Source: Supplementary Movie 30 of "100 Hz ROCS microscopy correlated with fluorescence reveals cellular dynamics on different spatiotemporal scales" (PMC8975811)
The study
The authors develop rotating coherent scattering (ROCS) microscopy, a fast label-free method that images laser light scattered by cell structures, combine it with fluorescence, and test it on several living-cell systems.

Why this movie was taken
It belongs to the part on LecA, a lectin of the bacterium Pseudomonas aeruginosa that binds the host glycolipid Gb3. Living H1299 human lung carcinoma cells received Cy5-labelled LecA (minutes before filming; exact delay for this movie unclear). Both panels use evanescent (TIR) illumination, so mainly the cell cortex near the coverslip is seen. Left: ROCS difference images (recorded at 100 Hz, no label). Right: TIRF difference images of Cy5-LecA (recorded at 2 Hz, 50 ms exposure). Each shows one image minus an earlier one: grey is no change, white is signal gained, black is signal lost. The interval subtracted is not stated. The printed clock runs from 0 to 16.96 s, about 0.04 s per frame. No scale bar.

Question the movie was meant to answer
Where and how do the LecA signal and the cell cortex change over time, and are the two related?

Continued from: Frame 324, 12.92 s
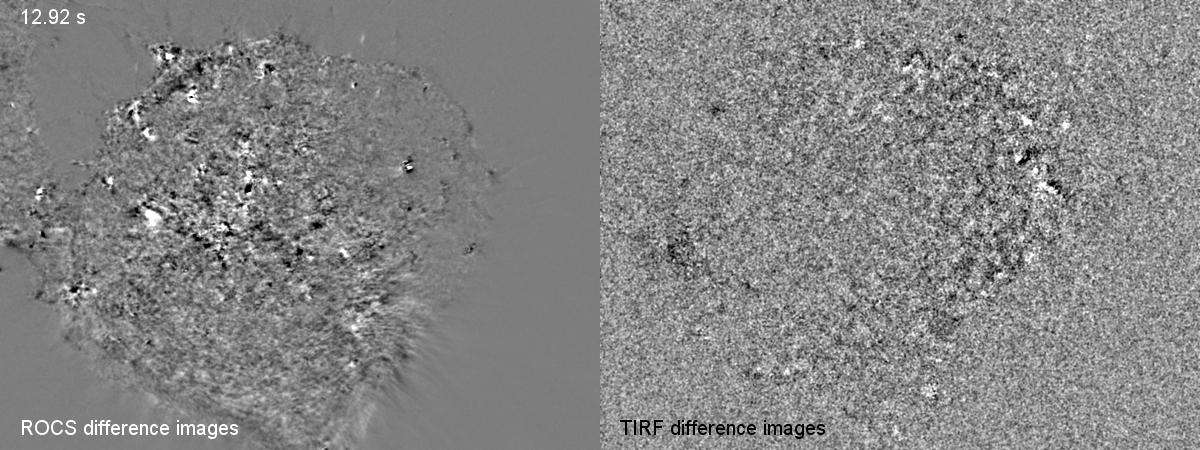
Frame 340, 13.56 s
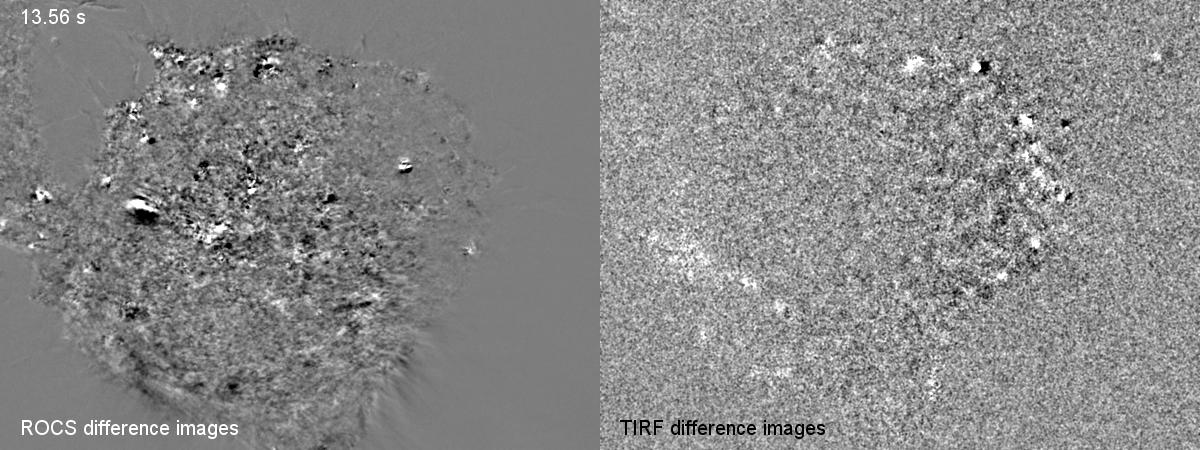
The cortical scatterer between the cell centre and the neighbour-facing margin rocks or shifts sideways as well as changing sign. It shows gain at 13.04 s, is weak at 13.12 s, and from 13.24 s shows adjoining loss and gain, with loss dominating at 13.44 s, gain at 13.48 s and a strong pair at 13.56 s. This qualifies my "without travelling" reading: a small lateral jitter of a tethered vesicle or fold fits better, although shifting interference could also make such pairs. The far-margin hotspot flickers briefly, then weakens.

LecA gains along the far rim at 13.00 s, then breaks into compact gains beside losses at 13.52 s, consistent with local cluster shifts on top of continued accumulation. The flank behind it is still losing, though least at 13.52 s. At that same update, loss at the neighbour contact becomes diffuse gain extending as spots along the adjoining lower margin, and even the centre turns slightly positive, so the contact change is probably part of a swing in height, focus or illumination shared across the underside. The gain lies near the rocking scatterer but does not cover it, and the scatterer was active beforehand, so coupling remains unproven.

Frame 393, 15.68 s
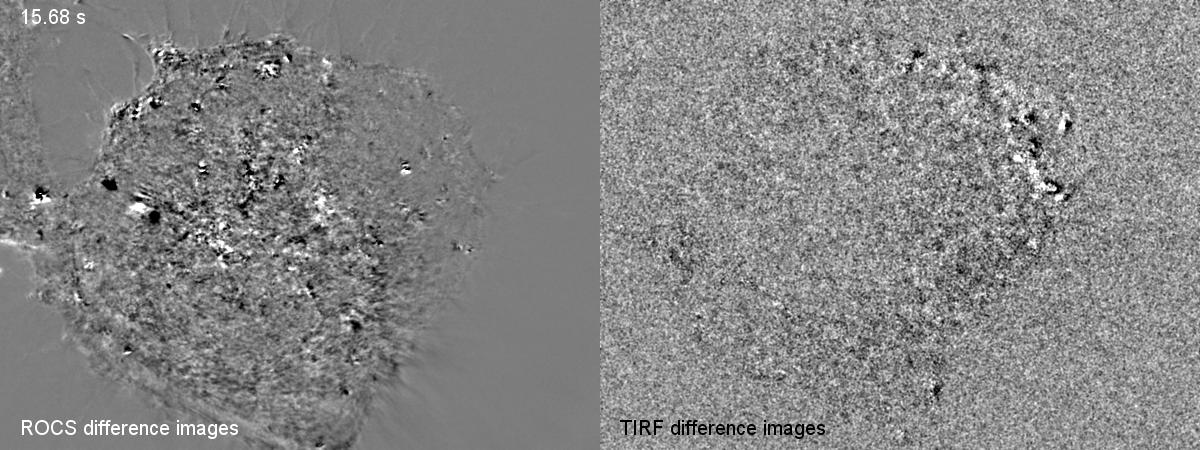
The cortical scatterer between the cell centre and the neighbour-facing margin stays highly active, with only brief pauses. Its gain-loss pair reverses by 13.92 s, it gains strongly at 14.28 s and shows parallel streaks at 14.64 s. It is nearly silent at 15.00 s, but loses strongly by 15.08 s, is still vigorous at 15.28 s, drops out at 15.32 s, and shows strong streaks again at 15.48 s before the pair at 15.68 s. The pauses last about a tenth of a second or less. A tethered vesicle or fold jittering and intermittently coming to rest would fit. The central grains and far-margin hotspot also keep fluctuating.

LecA gain at the neighbour contact stops at 14.00 s while that scatterer is still very active, and a diffuse loss appears at 15.52 s. This separation in timing weakens any link between them. The lower margin alternates gain, loss, gain, loss, but its gains are larger, so it ends with more LecA than it had at 13.56 s.

Along the far rim, LecA gains again at 14.00 s and at inner rim sites at 14.52 s, then gives way to tightly adjoining loss-gain pairs by 15.68 s, probably clusters shifting sideways. The cortical margin and filopodia sharpen simultaneously, so a small whole-field shift may exaggerate these pairs; fast motion of the cortex beneath remains comparatively weak.

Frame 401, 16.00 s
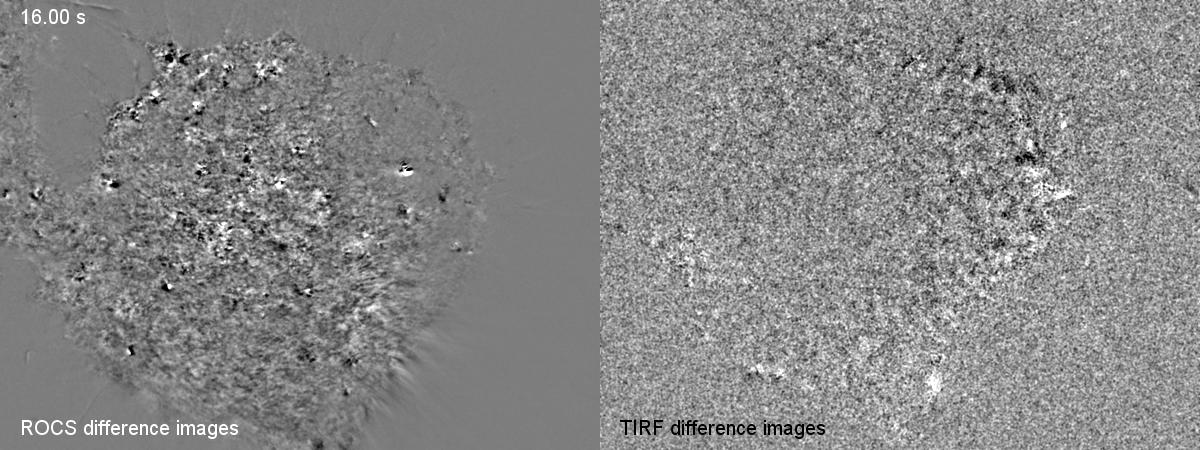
The lower-margin LecA spot flips from loss to gain by 16.00 s as diffuse loss at the neighbour contact becomes weak gain, again fitting membrane settling toward the glass, or a shared focus or illumination change. At the far rim the loss-gain pairs partly invert, with loss deepening inward and gain replacing a dark spot farther out. Clusters may have shifted back, but the cortical margin and peripheral fibres also lose the sharpness seen at 15.68 s, reinforcing my caution that a whole-field shift exaggerated those pairs.

The scatterer between the cell centre and the neighbour-facing margin bursts twice: it turns to loss at 15.72 s, quiets, returns as parallel streaks at 15.88 s and is nearly silent by 16.00 s, with no LecA counterpart. The central grains also reverse within tenths of a second. The tethered far-flank spot brightens strongly at 16.00 s, close to the changing LecA rim but not clearly beneath it. With LecA updating only once, their order cannot be determined.

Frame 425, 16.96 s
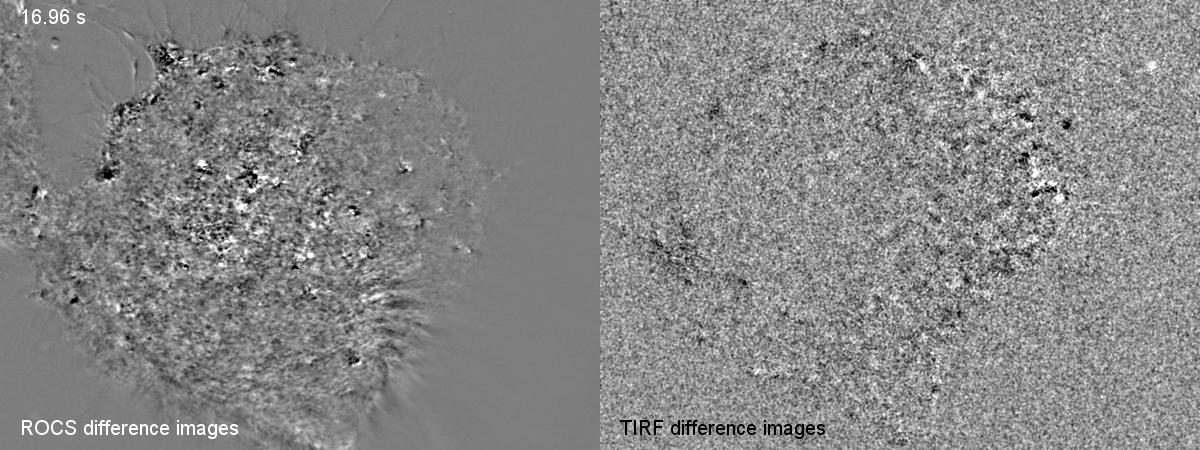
The scatterer between the cell centre and the neighbour-facing margin stays active, then falls quiet: it gains sharply at 16.16 s, shows parallel streaks at 16.32 s, loses heavily at 16.48 and 16.64 s, and from 16.80 s to the end stays near its early background level. A vesicle or membrane fold that swings near the glass and then leaves or settles would fit.

LecA updates at 16.52 s. The neighbour contact turns from weak gain to loss and the lower-margin gain stops, again suggesting membrane lifting or a shared focus change. The far rim breaks into fine adjoining loss-gain spots, probably clusters shifting, but gives back little of what it had accumulated. The contact loss lies beyond the scatterer without covering it. The compact LecA site on the upper neighbour-facing margin dims again over active cortex, but scattering there gains at 16.64 s and loses by 16.96 s, when filopodia sharpen too.

Overall, the cortex flickers reversibly at recurring sites, whereas LecA changes progressively: it dims across nearly the whole underside, ever more slowly, while compact sites on the far rim and lower margin end brighter than they began. Only the neighbour contact swings back and forth with little net change. Proximity between the two signals is occasional, and no consistent coupling is demonstrated.

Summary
LecA binds Gb3 on the outer membrane leaflet, above an actin cortex pressed against glass. Through all 16.96 s the cortex flickered at recurring sites: the central grains, the neighbour-facing margin, and a far-margin hotspot of radial streaks. Each scattering image covers only about 10 ms, and sites often flipped sign from one image to the next, which fits tethered vesicles, folds or membrane jittering in the evanescent field. No sustained retraction was visible. A scatterer between centre and neighbour-facing margin burst briefly at 6.12 s, became highly active at about 10.44 s and fell quiet after 16.76 s.

LecA changed progressively. Each LecA image shows the latest half second, so successive images can be added up. Signal fell over nearly the whole underside, fastest on the far flank, and the loss per update slowed to about a third of its initial rate. Filopodia dimmed too. Bleaching fits this breadth and slowing best, but uptake or unbinding could contribute. Against this decline, compact sites on the far rim and lower margin accumulated LecA in steps, for example at 7.52, 11.52 and 14.00 s, and kept it. The neighbour contact swung between gain (0.00, 4.52, 9.52, 13.52 s) and loss (6.00, 10.00, 12.52, 16.52 s) with little net change, largely in step with the centre and the margin far from the contact, so shared height, focus or illumination changes are likely.

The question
The movie shows where and how the signals change, and gives no sign that they are related. LecA falls most on the far flank and rises on the rim and lower margin. The cortex is most active beneath the centre, along the neighbour-facing margin and at the far-margin hotspot. Across the cell, places with variable LecA were neither more nor less active in the cortex. Local cortical activity in each half second did not predict the size of the local LecA change (mean correlation about -0.02, against 0.39 for cortical activity compared with itself). Brief proximity occurs at 4.08, 4.52 and 8.68 s. One LecA cluster on the neighbour-facing margin dims at most updates beside active cortex, but bleaching could explain that. LecA's 2 Hz sampling, the mismatch between 10 ms and 0.5 s differences, and the lack of an untreated control mean that weak or slow coupling, and cause, remain undecided.

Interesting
First, compact rim sites gain LecA while the membrane behind them dims. Clusters could be carried outward or captured there, or rim membrane could be settling onto the glass. The gain is clear; its cause is not. Track single clusters, with a membrane dye in a second colour to report height.

Second, fast cortical motion is weak at the far-rim gain sites, but undifferenced scattering of the same cell (Supplementary Movie 31, its first 5 s) changes there over half a second about as much as elsewhere. Ten-millisecond differences may therefore hide the slow cortical motion most relevant to LecA. Compare both signals at the same interval, before and after LecA and in Gb3-depleted cells.

Third, the scatterer beside the neighbour-facing margin switched from near-quiet to vigorous jitter within a few tenths of a second and later stopped. Motor-driven tugging of a tethered vesicle is one guess; a vesicle arriving and leaving, thermal motion or interference are others. The switch is clear, the mechanism unknown. Image labelled vesicles and actin alongside ROCS, then inhibit myosin or depolymerise microtubules.

